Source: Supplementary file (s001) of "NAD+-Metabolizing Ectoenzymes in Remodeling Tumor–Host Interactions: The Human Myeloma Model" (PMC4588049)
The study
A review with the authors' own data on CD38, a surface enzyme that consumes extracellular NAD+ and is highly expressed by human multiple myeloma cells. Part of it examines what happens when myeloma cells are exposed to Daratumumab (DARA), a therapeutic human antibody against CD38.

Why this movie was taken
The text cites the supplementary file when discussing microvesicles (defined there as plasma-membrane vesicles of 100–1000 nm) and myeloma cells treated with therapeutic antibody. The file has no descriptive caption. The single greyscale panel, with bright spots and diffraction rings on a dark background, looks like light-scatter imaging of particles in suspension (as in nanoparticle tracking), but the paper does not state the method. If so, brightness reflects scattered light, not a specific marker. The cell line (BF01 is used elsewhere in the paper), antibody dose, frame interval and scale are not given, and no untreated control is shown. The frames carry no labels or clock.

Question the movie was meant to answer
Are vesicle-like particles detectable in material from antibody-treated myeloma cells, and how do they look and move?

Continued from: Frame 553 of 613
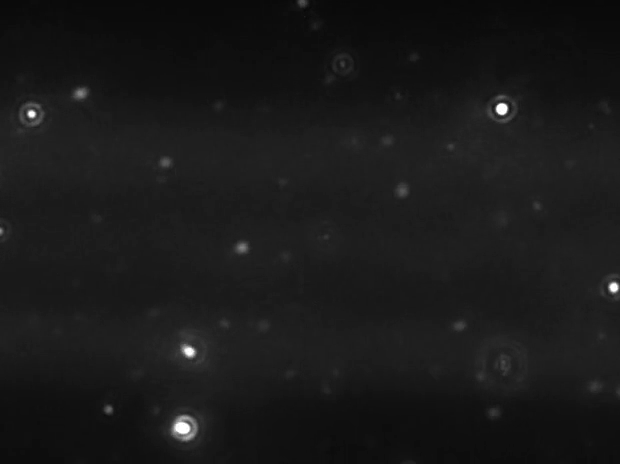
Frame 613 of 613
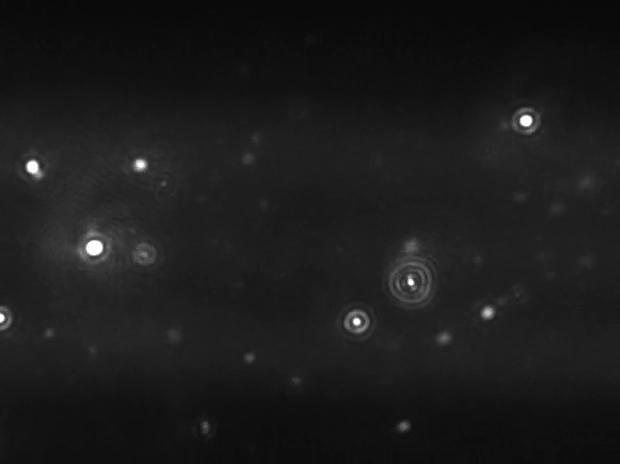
The suspension ends as it began, as separate bodies carried upward and leftward past one another, with no visible vesicle formation. The new bright body flares with a lopsided glow, then settles to a compact core without scattering fragments. A ringed neighbour appears close above it and ends beside it, their gap having widened early, so Brownian separation or loose association fits better than capture.

The off-centre spot seen earlier in a faint ring now separates from it, so that was probably overlap rather than a scatter flash. The spot briefly smears as a tumbling fragment could; the other particle probably is the one that later gains clear concentric rings, then nearly vanishes, by changing depth. On the right, a wide, diffuse ring flashes on and off repeatedly just above a compact particle, as a tumbling aggregate or fragment could. A smaller body beside them, probably the faint large one there before, gains strong rings and is visible at the same time as the wide ring, so they are separate.

Vesicle-like particles are therefore detectable, mixed with probable aggregates or debris. Their membrane identity, CD38 cargo, true size and dependence on daratumumab remain unshown.

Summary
Myeloma cells shed membrane vesicles spontaneously, and these reportedly carry CD38 with partner ectoenzymes and, during therapy, the antibody itself (PMC5357780). Daratumumab leaves CD38's NAD+-hydrolysing activity largely intact (PMC7795599), so such vesicles might keep consuming NAD+ away from the cell. This movie shows none of those steps. It shows a mixed suspension, probably of vesicles, aggregates and cell fragments, carried upward and leftward by flow. Brownian motion is clear: over two frames each particle's random steps are about as large as the upward drift, and they accounted for most differences in speed.

From frame 1 faint particles coexist with intense bodies. Some of the first bright bodies have left by frame 91, when another is entering. That body switches between rings, lobes and saturation (frames 113–235), shrinks to a round core at frame 241 without releasing fragments, and leaves by about frame 270. A second large body then crosses, steady at first, before collapsing to rings and leaving by about frame 440. Neighbours repeatedly approach, overlap and separate. By frame 613 separate bodies are still passing, with no budding, fusion or rupture seen.

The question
The movie answers this partly. Vesicle-like particles are detectable throughout: small discrete spots and concentric ringed bodies are clear at frames 1, 127, 207, 241 and 613. They look very heterogeneous and diffuse individually on a shared drift, and pairs that overlap later part (frames 127–137 and 397–475). Some flash on and off without their neighbours (frames 117–257 and 577–607), which suits tumbling aggregates or fragments better than round vesicles.

The movie does not show that any particle is membrane-bound, carries CD38 or measures 100–1000 nm. Without an untreated control, it cannot show that daratumumab caused their release. Brightness and ring width cannot give size here; the Brownian steps could, if scale and frame rate were known, but even then could not separate vesicle aggregates from large vesicles (PMC3760643).

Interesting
1. Some particles flash while close neighbours do not, and brightness changes are not shared across the field (frames 117–257, 577–607). They may be flattened or elongated fragments or antibody-linked aggregates that tumble. I am moderately confident of tumbling, but not of identity. Electron microscopy, or detergent treatment with a membrane dye, could separate vesicles from protein aggregates.

2. A few very bright bodies accompany many faint ones (frames 1, 127, 397). The second large body jitters about as much as compact particles, so it is probably not many times larger, and glare misleads. Such bodies could still be small apoptotic bodies or debris, which would suggest that some cells died. My confidence is low. Annexin V, DNA dye and CD38 staining, with untreated and isotype-antibody controls and calibrated tracking, would test this.

3. Two close pairs keep company for some fifty frames, overlapping or nearly touching, before parting (frames 397–463, 451–531). If these are vesicles still coated with bivalent antibody, crosslinking between them may be weak and reversible. My confidence is low, since overlap in depth need not be contact. Two-colour labelled vesicles in still fluid, with intact daratumumab or its monovalent Fab, would test for clustering.

